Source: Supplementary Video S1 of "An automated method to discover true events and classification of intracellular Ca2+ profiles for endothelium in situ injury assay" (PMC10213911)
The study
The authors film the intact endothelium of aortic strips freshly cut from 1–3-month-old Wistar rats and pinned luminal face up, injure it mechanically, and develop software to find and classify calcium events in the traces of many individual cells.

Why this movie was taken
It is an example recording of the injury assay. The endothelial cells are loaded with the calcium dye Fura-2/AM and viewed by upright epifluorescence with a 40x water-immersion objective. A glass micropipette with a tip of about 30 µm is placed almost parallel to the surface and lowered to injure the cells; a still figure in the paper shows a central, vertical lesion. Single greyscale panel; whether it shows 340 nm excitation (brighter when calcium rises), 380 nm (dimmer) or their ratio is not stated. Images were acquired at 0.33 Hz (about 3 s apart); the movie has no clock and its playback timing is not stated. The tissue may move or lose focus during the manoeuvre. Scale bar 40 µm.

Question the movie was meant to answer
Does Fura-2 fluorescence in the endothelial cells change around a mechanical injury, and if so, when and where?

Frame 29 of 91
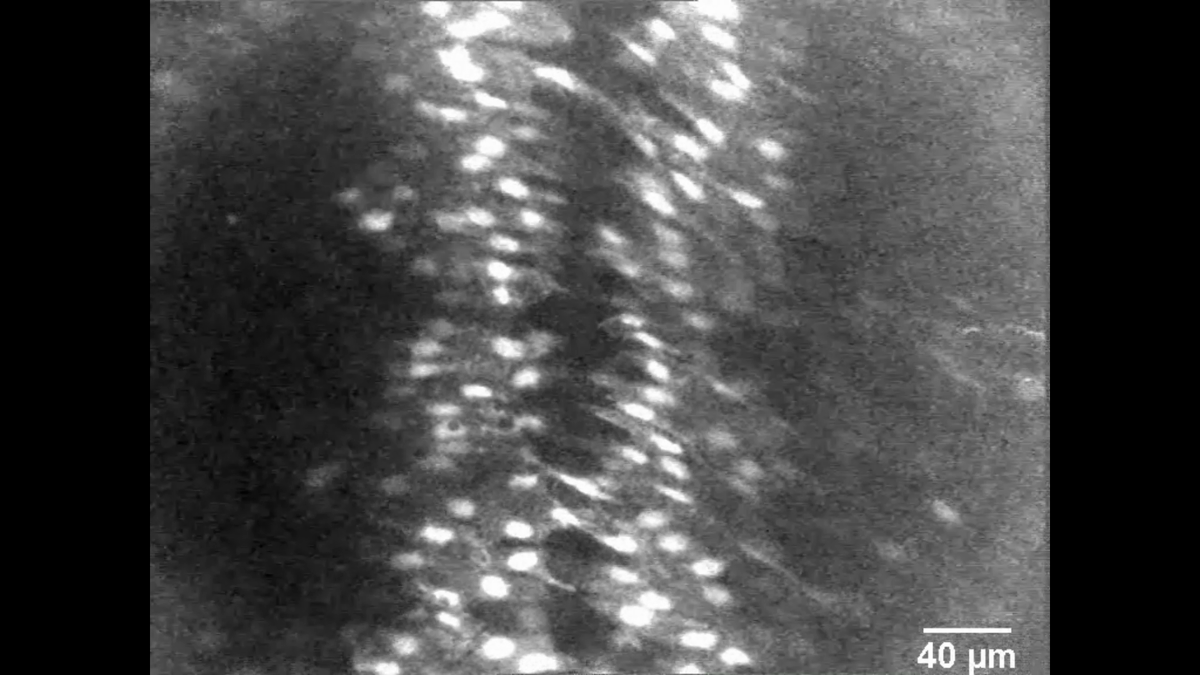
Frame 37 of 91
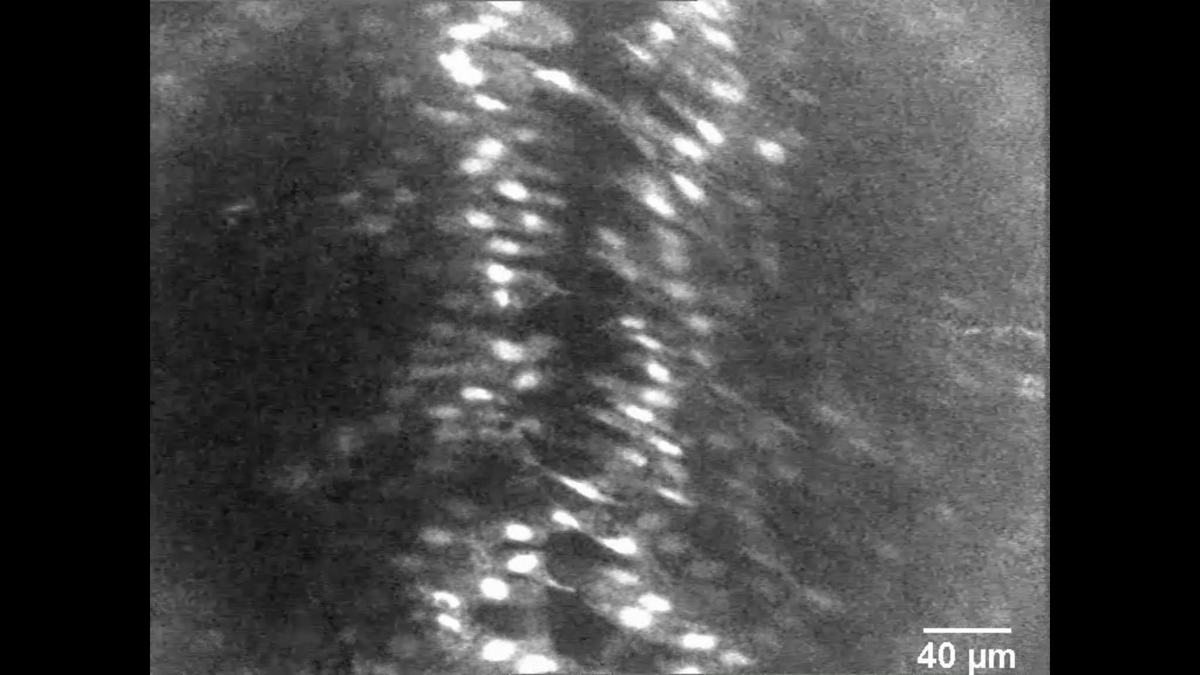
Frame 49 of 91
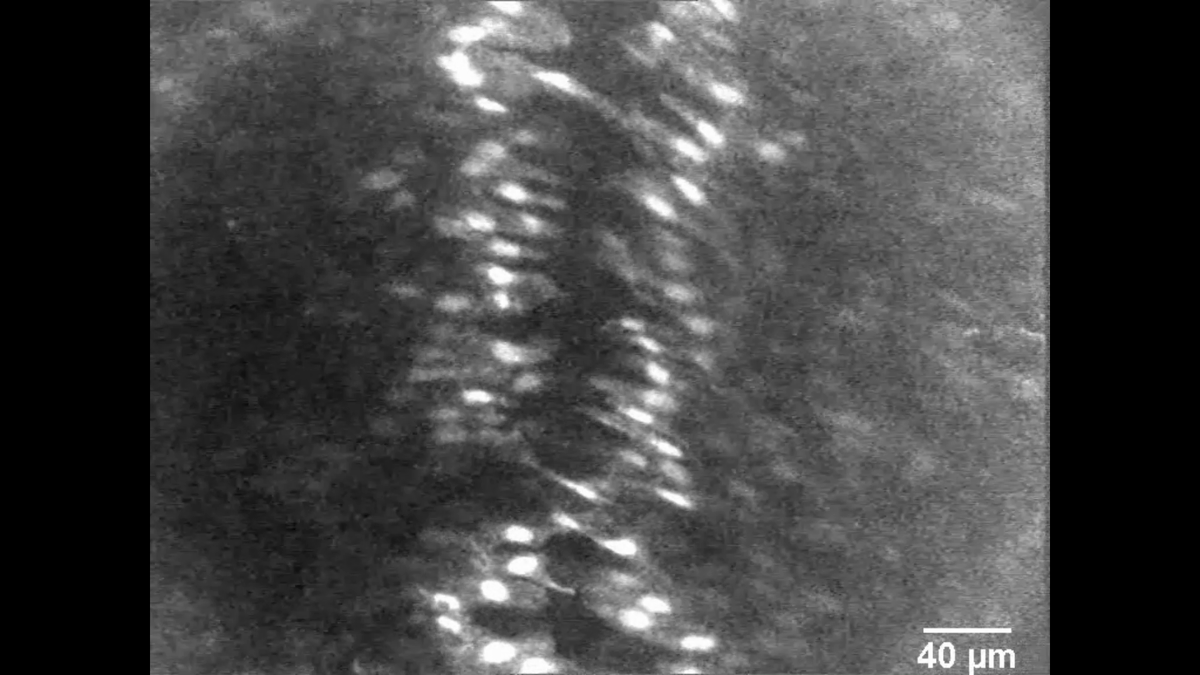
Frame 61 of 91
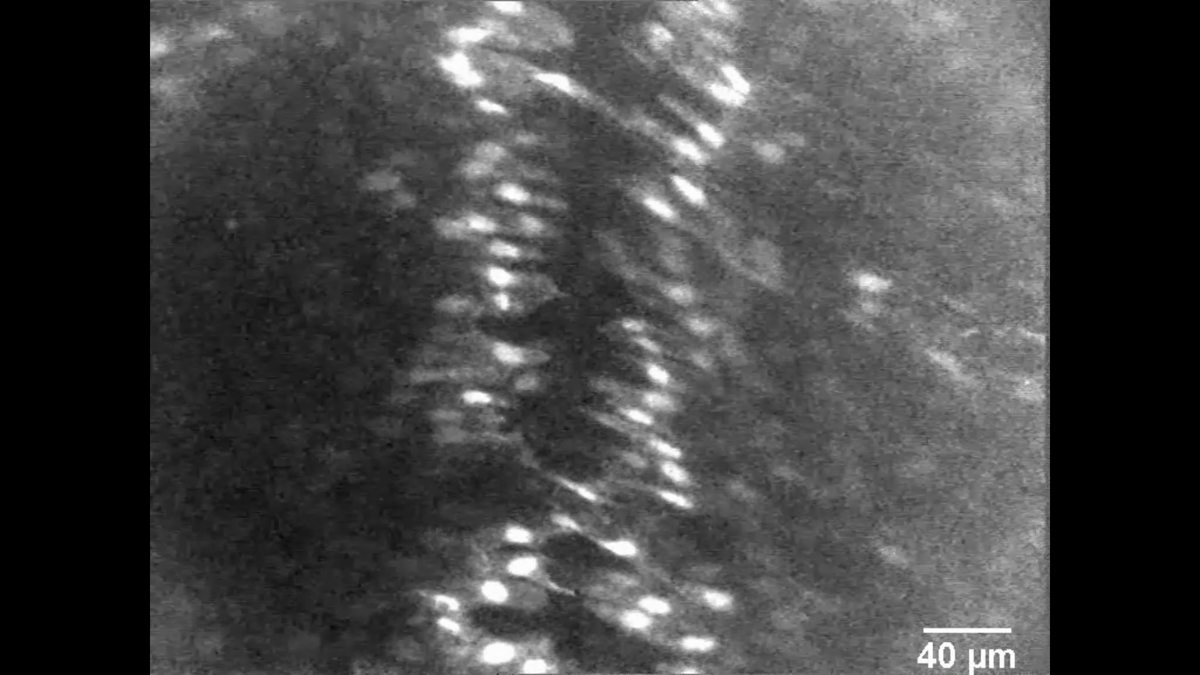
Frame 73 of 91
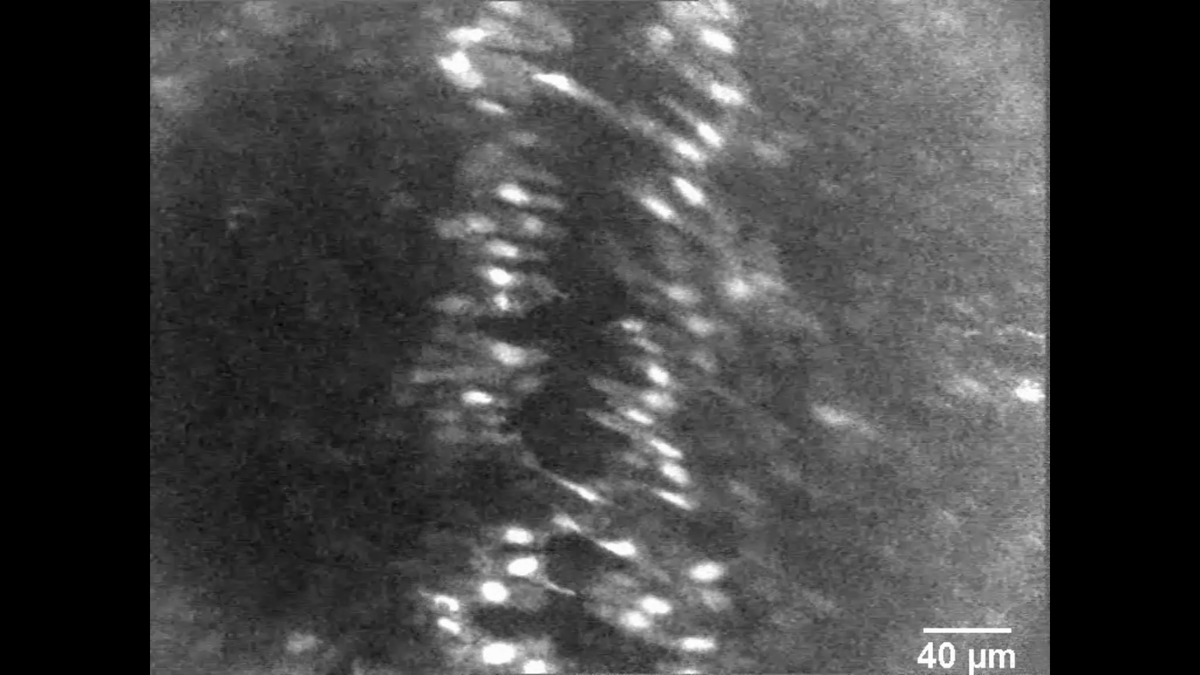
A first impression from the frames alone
A whole patch of wound-edge endothelium recovers early, while directly adjacent border cells stay elevated to the end. Seen: several adjoining cells and the thin cytoplasm between them, including a cell on the lane, are bright at frame 23, fade between about 29 and 37, and leave a dark wedge from the lane out to resting tissue. Cells one or two diameters below remain bright through frame 91. Distance from the lesion therefore does not explain which cells stay high. Inference: recovery may be shared by a coupled patch (common IP3 or calcium load, intact seals), or these cells may have escaped membrane damage. Dye loss is a poor explanation for at least one member, which flashes again at 85-88.

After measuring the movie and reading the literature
Some wounded-vessel cells dim early beside bright neighbours
After the lining of one rat artery strip was scratched, seven neighbouring cells by the wound lost their calcium-dye brightness early while cells one or two diameters below stayed bright to the end, but fast and slow cells are mixed along the whole wound and it is not settled that the seven act as a unit.

What cannot be settled comes first: there is one injury, no second movie, no junction block, no membrane dye and no ratio. Mechanism is untested.

When the pipette scrapes the aortic lining, cells on both sides of the lane light up. The first reader saw part of the left border go dark early. That is real. Wedge cytoplasm, which is not clipped, climbs from 43 to 107 and is back at 43 by frame 40, while one point above and one below stay above 100 to frame 82; a second point below falls to 82. All seven patch nuclei recover, reaching half between frames 28 and 37, and four nuclei listed below stay at 88-100% of their rise. "Directly adjacent cells stay elevated" needs narrowing: of four measured nuclei within 23 um, one is sustained. Above the wedge the change is gradual.

Focus is an unlikely cause, since two adjacent sustained nuclei keep their sharpness. Dye loss is excluded for the one nucleus that fires again at frames 85-88; two others end dimmer than before injury, so it is only unlikely for them.

Is the patch a unit? Along the wound, 41 of 96 nuclei recover. Position matters, non-monotonically: 7 of 8 nearest the lane, 6 of 36 at 28-56 um from the lesion axis, and 16 of 29 farther out. Some near the lane may be dying. With position held fixed, 24 of 34 close left-flank pairs are alike against 19.1 expected (p 0.043); on the right, 23 of 37 against 20.0 (p 0.18); without the patch, 41 of 64 against 36.0 (p 0.10). Patch timing is tighter than a random seven recovered nuclei at p 0.054, yet nearby recovered pairs overall are not clearly synchronous (p 0.13), and the re-flash stays in one cell. I favour a mosaic of short and long responders with weak neighbour likeness. Coupling or a local difference in injury remains possible.

The source paper calls the response heterogeneous and plots fast and slow decays (Figs 2, 7) without mapping them. Earlier work on this preparation attributes the long phase to entry through hemichannels left unpaired by lost neighbours; the high recovery nearest the lane does not fit its simplest form, but I could not map contact with the gap. Clusters of like cells are known in endothelium for acetylcholine sensitivity and clustered wound-edge activity in corneal epithelium. What is left is a map of recovery in one injured field: a new case of known heterogeneity. Playback spacing is uncertain, so decay is given in frames.

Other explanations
1. Shared recovery by coupling, about 15%; needs a gap-junction block, not available. For: half-decay spread 2.66 frames in the patch against 5.59 in 34 other recovered nuclei; seven random recovered nuclei are as tight in 5.4% of draws, borderline. Against: nearby recovered pairs (<60 px) are not clearly more alike in timing (5.0 against 6.0 frames, 26 pairs, p 0.13); onset-to-half time varies from 5 to 15 frames within the patch; one member re-flashes alone. Absence of a shared flash does not prove absence of junctions.
2. Local injury or contact difference, about 20%; needs a membrane-impermeant dye and a contact map, neither available. For: prolonged entry through unpaired hemichannels is published here; bridging cells cross the lane beside the patch. Against: the nuclei nearest the lane recover most (7 of 8), opposite to the simplest version, though some may be dying.
3. Dye loss or lysis, under 5%. Excluded for the 1 nucleus that re-flashes. Against my reading: late brightness is below pre-injury for (505,317), 57 against 68, and (480,241), 35 against 50; (460,283) 54 against 58 is near it and (445,309) 66 against 46 above. Dye loss is therefore unlikely for the patch but not excluded cell by cell without a ratio.
4. Focus, drift, scaling or clipping, under 3% for the wedge. Edge sharpness of 2 sustained nuclei is steady (22-26, f23-82) and unclipped cytoplasm differs. Clipping can hide decay in sustained nuclei.

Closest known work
Nearest: PMC3851245 (opened, passages). Same group and preparation: release peak, then long decay by entry through unpaired connexin hemichannels; the wave does not pass the fourth row; averages from the first row. Left as new: side-by-side early and late recovery mapped in one field, and a band of mostly sustained nuclei between lane and fringe.
PMC4836367 (opened, passages): like acetylcholine sensitivities cluster in intact arterial endothelium. Same: neighbour likeness. Differs: no wound, no recovery.
PMC6481807 (opened, passages): corneal epithelial scratch; repeated calcium events in clusters at the edge, cluster number unchanged by a connexin inhibitor. Differs: tissue; activity rather than early return.
PMC13738708 (opened, abstract-length record): laser-injured endothelium, first ring differs and is blocked by carbenoxolone. Differs: no recovery patches in the text available.
The group's 2008 and 2012 injury papers did not appear in the search and were not read.

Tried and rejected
Drift, focus and clipping as the cause of the wedge. First autocorrelation (0.43-0.49 at 35 px) set aside: pairs under 30 px include double detections and glow; at 30-45 px it is 0.13-0.16, p 0.07-0.08. My first draft said patch timing was not special because ranges overlap; the direct test is borderline (p 0.054), so that is withdrawn. It also called the seven nuclei no larger than chance; the linked-group test does not capture all seven, so that is withdrawn too. Its 46 px spacing is corrected to 49 px. 5 of 41 recovered nuclei pass half height again later, 1 in the patch; the other four were not checked by eye. One script failed after its distance table and was rerun; one paper was opened by a mistyped id and ignored. Not possible: ratio, dye-exclusion, junction block, contact map, second movie. No multiple-test correction; the patch was chosen after the fact.

